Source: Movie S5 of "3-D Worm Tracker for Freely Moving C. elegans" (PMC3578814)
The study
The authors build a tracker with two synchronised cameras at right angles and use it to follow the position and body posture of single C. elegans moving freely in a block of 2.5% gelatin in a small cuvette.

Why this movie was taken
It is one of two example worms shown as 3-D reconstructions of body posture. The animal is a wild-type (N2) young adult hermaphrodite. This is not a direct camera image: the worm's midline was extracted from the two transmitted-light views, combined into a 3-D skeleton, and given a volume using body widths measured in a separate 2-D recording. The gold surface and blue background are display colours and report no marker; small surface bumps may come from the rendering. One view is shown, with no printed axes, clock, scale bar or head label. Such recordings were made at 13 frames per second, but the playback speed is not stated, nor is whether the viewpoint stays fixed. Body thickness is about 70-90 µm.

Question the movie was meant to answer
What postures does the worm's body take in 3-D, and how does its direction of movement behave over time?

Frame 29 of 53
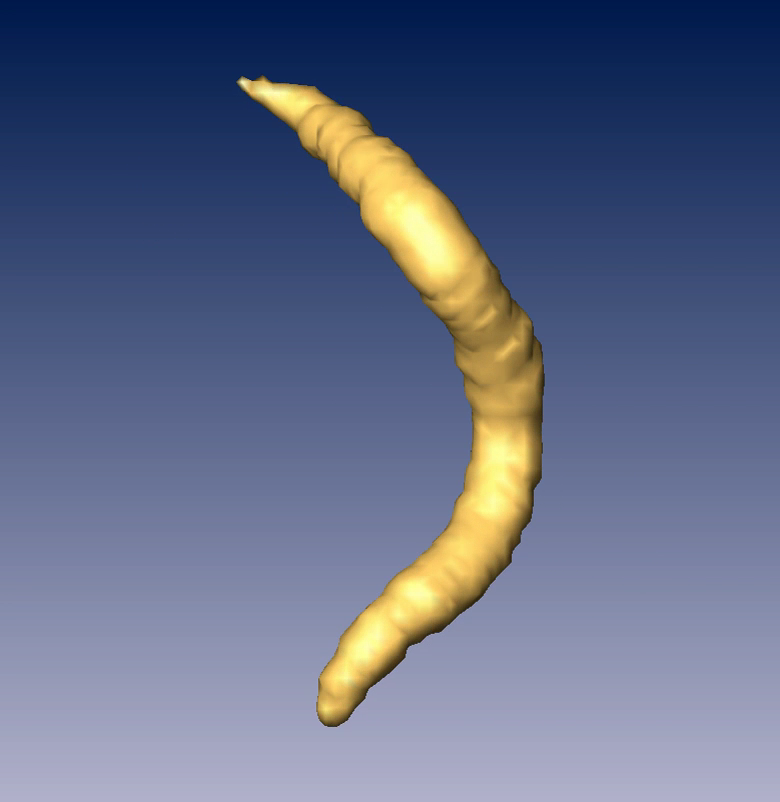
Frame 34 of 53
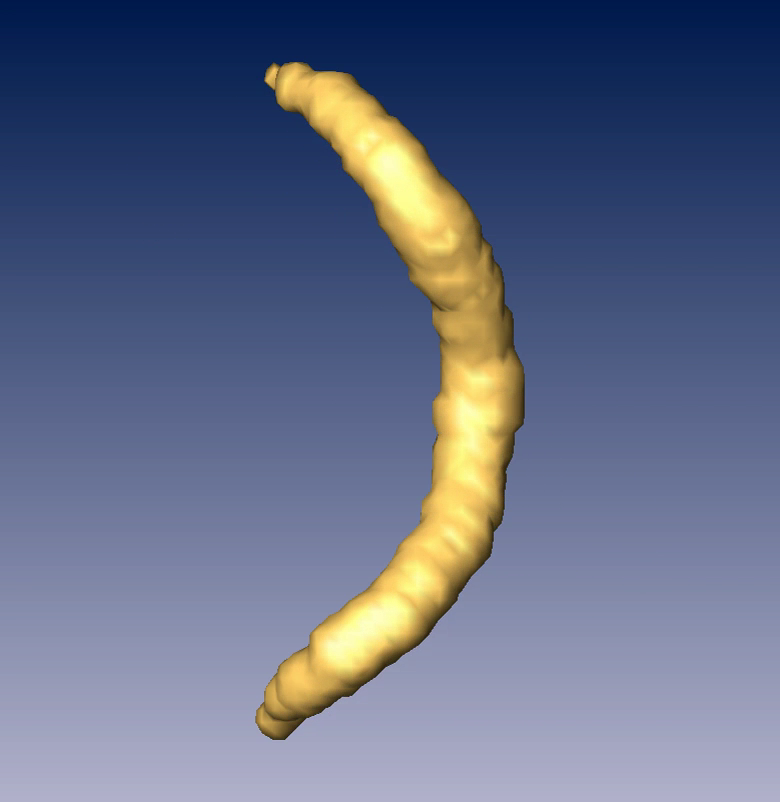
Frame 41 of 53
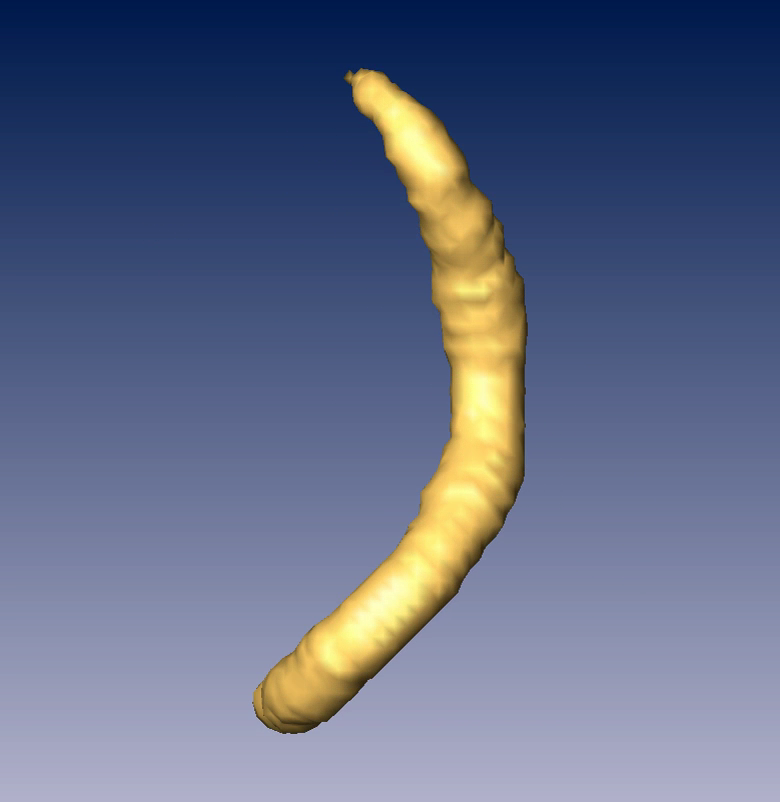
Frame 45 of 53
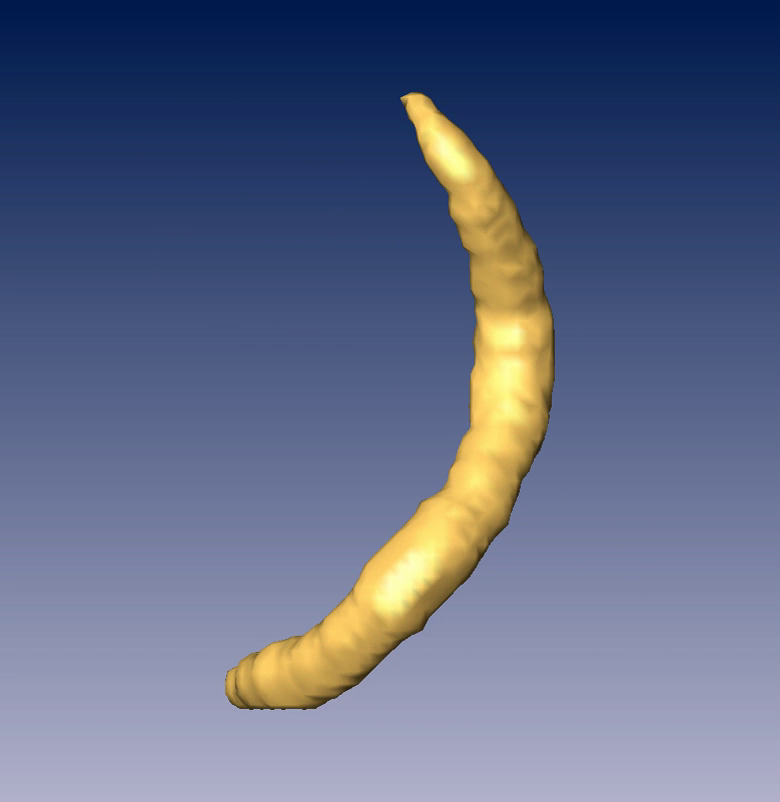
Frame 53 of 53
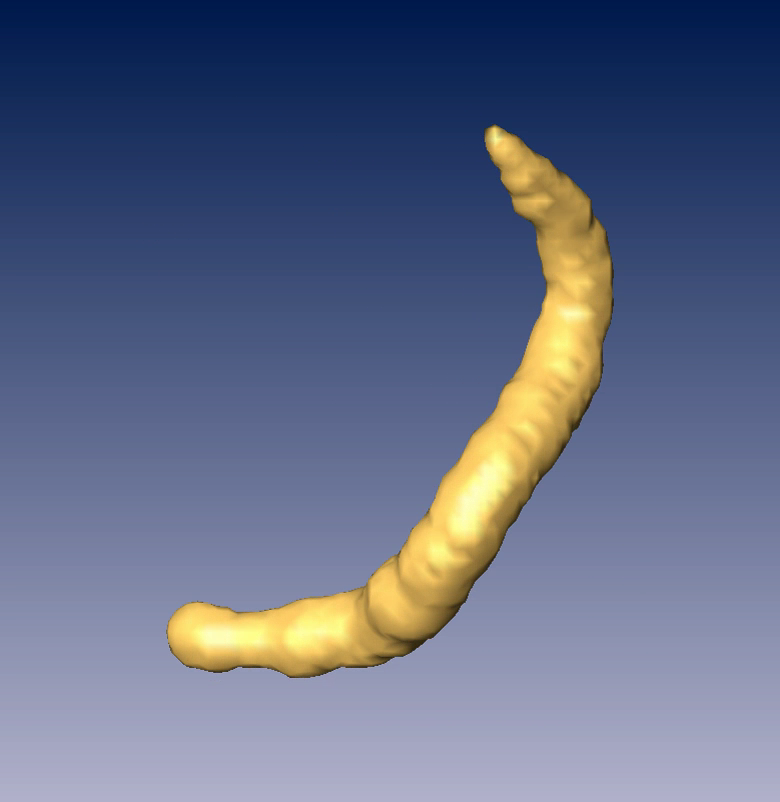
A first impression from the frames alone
Two successive travelling bends curve to the same side with no visible opposite bend between them. Seen: a second bend appears at the rounded end by about frame 43. It then moves toward the fine tip behind an older bend of the same sense. The trunk between them is nearly straight, and by frame 53 the bends lie roughly half the visible body length apart. Known: ordinary crawling alternates dorsal and ventral bends. Inference, three readings: (1) a steady curvature bias is added to the wave, cancelling the opposite half-bend into a straight stretch, which would be steering in a plane; (2) the opposite half-bend lies in depth, giving a corkscrew-like posture; (3) the body is rolled or twisted about half a turn between the bends, so a dorsal and a ventral bend project to the same side. Reading (1) weakens my earlier claim that this pattern alone implies a non-planar posture.

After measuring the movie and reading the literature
Worm's missing opposite bend lies in depth
In one worm, two bends that seem to curve the same way with a straight stretch between them are a viewing effect: the paper's own second view of the same worm shows an opposite bend, which points along the line of sight in this movie while the worm turns.

What could not be tested comes first. The authors' stored 3-D midlines and the raw camera views of this worm were not available, so the depth of each bend could be checked in only one printed posture, by eye.

The first reader saw two successive bends curving to the same side with a nearly straight trunk between. The pixels confirm this for one event in one worm. A new bend appears at the rounded end at frame 43. At least two same-sign peaks are separate in all 7 distinct images from frame 45 to 53, and at the end they sit at 0.18 and 0.72 of the projected body, with no clear opposite bend between them. The same measurement finds alternating bends in Movie S4, so the absence is not a blind spot. Most visible curvature already has this sign well before frame 43.

The rounded end is the head, as Fig 4B marks, so the bends travel from head to tail, as in forward crawling.

Fig 4B shows this worm in three views, and the movie corresponds to its Y-Z column. At 3 s, close to the last frames, the X-Z view is an ordinary S. Combining its midline with the movie's places an opposite bend at about 0.5 to 0.65 of the body, inside the trunk that looks straight; the main component of bending reverses there. The first reader's own refutation test, an ordinary opposite bend between the two, is therefore largely met. Their reading that the missing half-bend lies in depth is supported, though a regular corkscrew is not shown. Steering in a plane, alone, fails.

The text says this animal began as a flat S and that its direction left that plane by about 40 and then 80 degrees. My rough planarity index moves the same way, from about 0.07 to 0.18-0.19, and a later paper finds curving and non-planar posture correlated in gelatin. What drives the turn is untested.

Some measurements cut against a neat story. The older bend and the hidden bend are about 126-129 degrees apart rather than 180, and the two visible bends are roughly 75 degrees apart in 3-D, so neither 'almost parallel' nor 'the same bend twice' fits well. The reconstructions from frames 51 and 53 disagree near 0.65 of the body. The hidden bend has little tilt toward the visible side, which weakens the idea that every bend tilts equally to steer. These values come from a small panel and ignore perspective.

I conclude that the pattern is a viewing effect on a turn the paper already shows; only the remark about same-sided bends in one view is absent from its text.

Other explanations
1. Purely planar steering in the view plane, with no opposite bend: about 3%. Against: an opposite bend is printed in X-Z and the y-component reverses. A steady curvature in the viewed plane does remain as a description (76% versus 5%); its muscular cause is untested.
2. Roll or twist between bends: not tested, about 15% as a contributor. For: bending vectors 126-129 deg apart, not 180. Against: wide error, no dorsal/ventral marker, and local disagreement of the two reconstructions. A full half-turn making dorsal and ventral bends project alike is not needed.
3. Corkscrew-like posture: about 12%. For: non-planarity 0.18-0.19, and the newer visible bend (0.7-0.9, frame 53: (115,58,-213) and (91,-6,-198)) is not parallel to the older visible one (229,-329,-49 decile in frame 51); the two differ by roughly 75 deg by arithmetic on a check. Against: the main component reverses between the older and hidden bends; too few bends in view, and the head is where the reconstruction is weakest.
4. Reconstruction artefact: about 5%. The projected bends are smooth and travel through 7 distinct images; but the method cannot reconstruct a bend in the plane of the two camera directions and averages rows of equal Z, so the flat head end is least reliable.

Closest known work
Nearest: PMC3578814 (source, opened, checks, and Fig 4B): same worm and posture in three views. Left as new: only the remark that successive bends share a sign in the Y-Z view, which is a viewing effect.
PMC4424945 (same group, 2015, opened): wild-type worms in 3-D gelatin; non-planar deviation mostly 0-0.3, curving rate 12.5 v 7.4 deg/frame in 3-D v 2-D, correlated with non-planar deviation (r = 0.28). Same: curving goes with non-planar posture. Differs: population statistics, no sign of each bend, thickness-corrected index, so not directly comparable with my R3/R1.
PMC6040744 (passages opened): light-field 3-D postures, non-planar deviation, curving rate, and a 'rolling frequency' for swimming worms. No same-sided bends in the passages read.
PMC7819614 and PMC4653917 (search openings only, checks, not opened): steering and shallow turning in thermotaxis and acid avoidance.

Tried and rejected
A first midline script printed nothing and was rerun. Figure files are not available to the sandbox, so Fig 4B was digitised by eye. The X-Y panel was used only for head depth, because its scale, perspective and axis labels do not agree with the other panels. The idea that all opposite bends tilt equally to one side was weakened by my own vectors and lowered from 0.2 to 0.1. Exact frame matching to the 2 s panel was abandoned (removed frames). Movie S6 was not measured. Searches for roll, torsion or helical steering gave no paper describing the same-sided pattern.

